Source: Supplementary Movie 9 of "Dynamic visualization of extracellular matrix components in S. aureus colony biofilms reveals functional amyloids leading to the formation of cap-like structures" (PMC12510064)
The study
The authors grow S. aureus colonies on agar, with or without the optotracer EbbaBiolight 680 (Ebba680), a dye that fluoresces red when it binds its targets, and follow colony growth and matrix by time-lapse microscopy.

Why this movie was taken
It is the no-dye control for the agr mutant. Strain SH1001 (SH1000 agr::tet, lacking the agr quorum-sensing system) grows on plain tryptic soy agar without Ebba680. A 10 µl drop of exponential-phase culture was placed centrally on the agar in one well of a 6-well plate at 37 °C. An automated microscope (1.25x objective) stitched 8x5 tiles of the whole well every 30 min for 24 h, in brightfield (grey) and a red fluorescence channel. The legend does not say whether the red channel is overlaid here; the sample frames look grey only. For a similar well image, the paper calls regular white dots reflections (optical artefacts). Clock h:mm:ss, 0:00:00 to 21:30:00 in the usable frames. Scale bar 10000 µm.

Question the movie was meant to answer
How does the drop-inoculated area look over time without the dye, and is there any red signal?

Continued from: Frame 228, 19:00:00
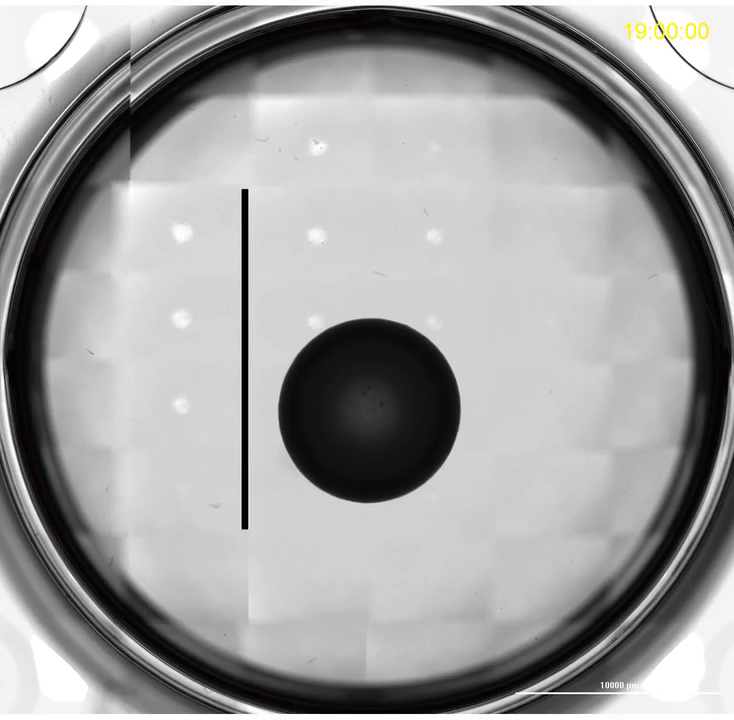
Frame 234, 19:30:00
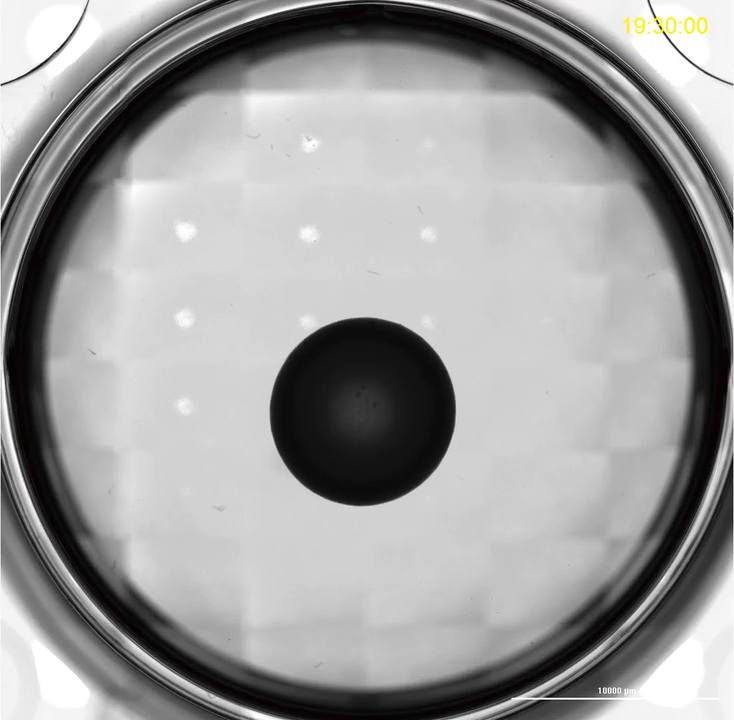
The colony shows no clear biological change in this half hour. It looks about 2% wider, but the scale bar and the spacing of fixed marks enlarge almost as much, because this image is stitched at a different scale. Measured against the bar, its diameter stays near 8.9–9.1 mm, with any real gain no more than about a pixel. Taken at face value, the apparent enlargement would mean an edge advance several times faster than before, so the frame does not support a burst of spreading. It does fit marginal cells still dividing and pushing at about 40 µm per hour, which would add only about one pixel to the diameter.

The central microcolonies keep their arrangement and the slightly more transparent core persists, so inner cells show no detectable rearrangement or loss. Slight angles in the outline probably come from tile joins rather than faster-growing sectors. No red signal is visible.

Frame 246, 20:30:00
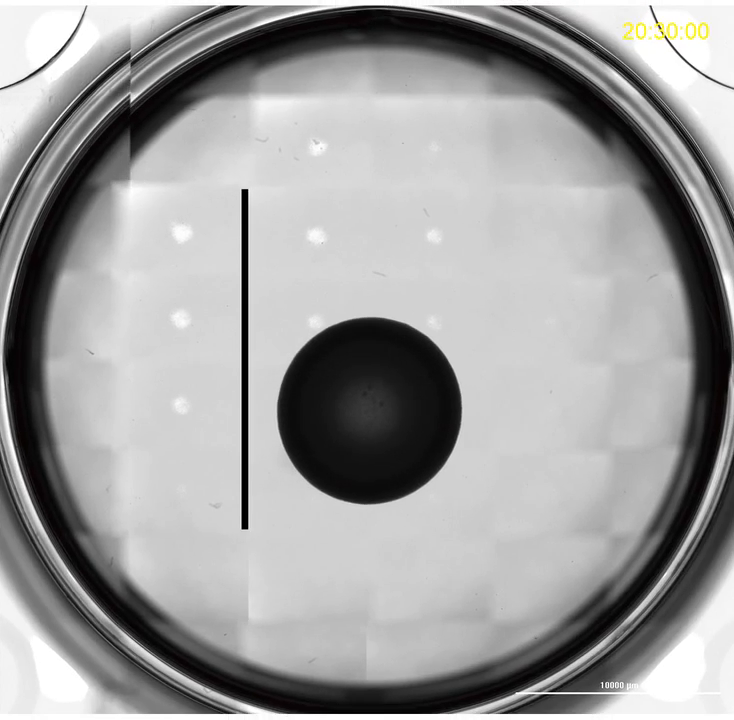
The marginal cells are probably still dividing and pushing outward, at a pace this hour can only just resolve. Measured against the scale bar, which shrinks slightly in the differently stitched 20:30 image, the diameter goes from about 9.0 to 9.1 mm. That fits the earlier edge advance of about 40 µm per hour and gives no evidence of arrest.

The colony now covers somewhat over 40% more area than the original drop. The outermost 0.7–0.8 mm therefore lies on agar that the drop did not wet, and this apron is lighter than the dark ring at the old rim, as if its cells form a thinner layer. Most of the colony still sits on the founders' footprint. The central microcolonies and the more transparent core keep their pattern, so cells there show no visible rearrangement or dispersal.

No obvious red signal is visible without Ebba680. After 20:00 a few small patches of the densest zone carry a trace of red, at the smallest step the video can record. It could be weak autofluorescence of a very dense cell mass or a compression effect, and it is far too faint to count as staining.

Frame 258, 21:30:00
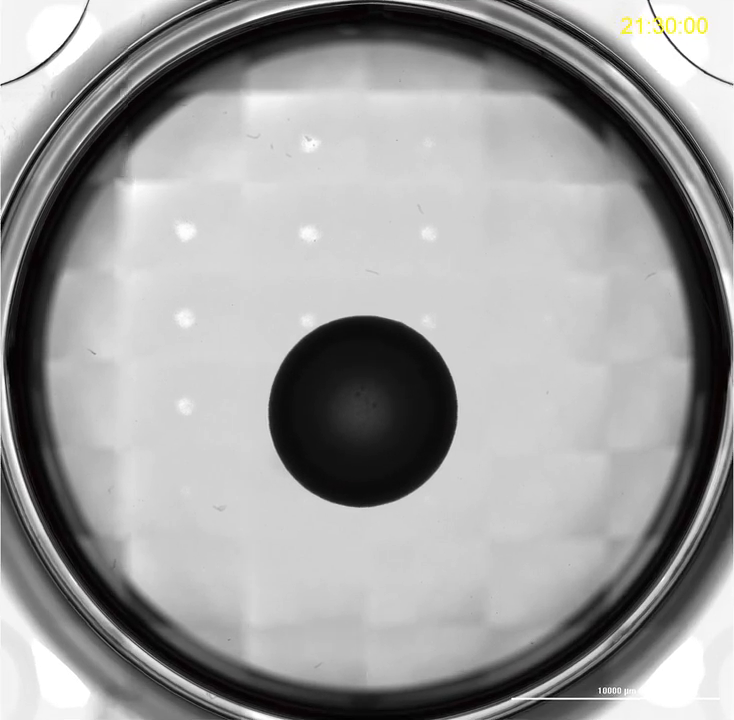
The marginal cells are probably still pushing the colony outward at 21:30, with no sign of arrest. The image is enlarged about 2% by different stitching. Measured against its own scale bar, the diameter is about 9.1–9.2 mm, a gain of less than 0.1 mm since 20:30. That fits the pace of about 40 µm per hour but is too small to prove it.

The long record is firmer: the edge has crept outward from about 7.8 mm diameter at 4:30, without a pause and with at most a slight slowing. The colony covers less than a tenth of the agar surface, and small nutrients take roughly a day to diffuse a centimetre, so fresh agar probably keeps resupplying the edge while buried cells run short. Transmitted light inside has almost stopped falling, which could mean that thickening has nearly ended or only that the layer is too opaque to show more.

The central microcolonies and more transparent core persist, so the agr mutant's mass shows no visible clearing or dispersal. Without Ebba680 there is still no red signal beyond the same barely recordable trace in a few patches of the densest zone.

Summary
*S. aureus* cells without agr build a colony by dividing in place and pushing neighbours outward. At 0:00 the inoculum is a barely visible patch about 7.6 mm wide, dotted with a few specks. By 2:30 a lawn has filled it, and specks inside it have grown as microcolonies. From 2:30 to 8:30 the cells pile up, most densely in a ring at the old drop rim, either because drying left more founders there or because rim cells had unused agar beside them.

Outward growth starts at about 2:00 and reaches roughly 43 µm per hour between 4:30 and 7:30. It then holds near 40 µm per hour, with at most a slight slowing to about 38, taking the diameter from 8.0 mm (7:30) to 8.5 mm (13:00), 8.9 mm (18:00) and 9.1–9.2 mm (21:30). The new growth forms a lighter apron outside the ring. The colony grows more opaque until about 20:00, ever more slowly. A more transparent core and central microcolonies persist, the margin stays smooth, and no arrest or dispersal is visible.

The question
Without dye, the drop area changes from a faint disc (0:00) to a dense, smooth, round colony (8:30) that slowly widens until 21:30. The same strain with Ebba680 (companion Movie 8) expands at about the same pace, so the dye does not cause this growth pattern. The movie answers this part clearly.

No red signal is visible up to 20:00, and after that only a trace at the limit of the video in a few patches of the densest zone. With Ebba680 the same strain shows a red ring from about 6:00 that brightens to the end, so that red depends on the dye. The red channel is probably overlaid here too: the dark well wall carries a faint red tint in both movies, whereas an empty tile gap is neutral. Display settings are unknown, so weak autofluorescence cannot be excluded. The undyed wild type (Movie 2) also creeps outward slowly, at roughly 35 µm per hour, so this medium gives no sign of agr-driven spreading, though drops and runs differ.

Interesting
First, the edge advances at a nearly constant pace from 4:30 to 21:30. A narrow rim probably drives spread, but nutrients need not set its width: in *E. coli* colonies mechanical crowding does (PMC6411370, PMC12106844). I am sure of the pace, less of the mechanism. Varying nutrient and agar concentration separately would test it.

Second, the interior does not stretch. The central microcolonies keep their spacing from 2:30 to 21:30 while the colony widens by 20%, and the large microcolony near the margin stays in place at least until 15:30 as the edge moves from about 0.3 to 0.9 mm beyond it. Confidence is fairly high, with only a few markers. Sparse fluorescent cells or beads could map the movement through the depth.

Third, the darkest ring stays at the original drop rim while the edge moves on, with a paler core inside and a lighter apron outside. Founders left by drying, or early fast stacking at the rim, could explain it; the core could be thinner, less tightly packed or partly lysed. I am confident of the pattern, not its cause. Height maps, live/dead staining and drops dried to give an even inoculum would separate these.

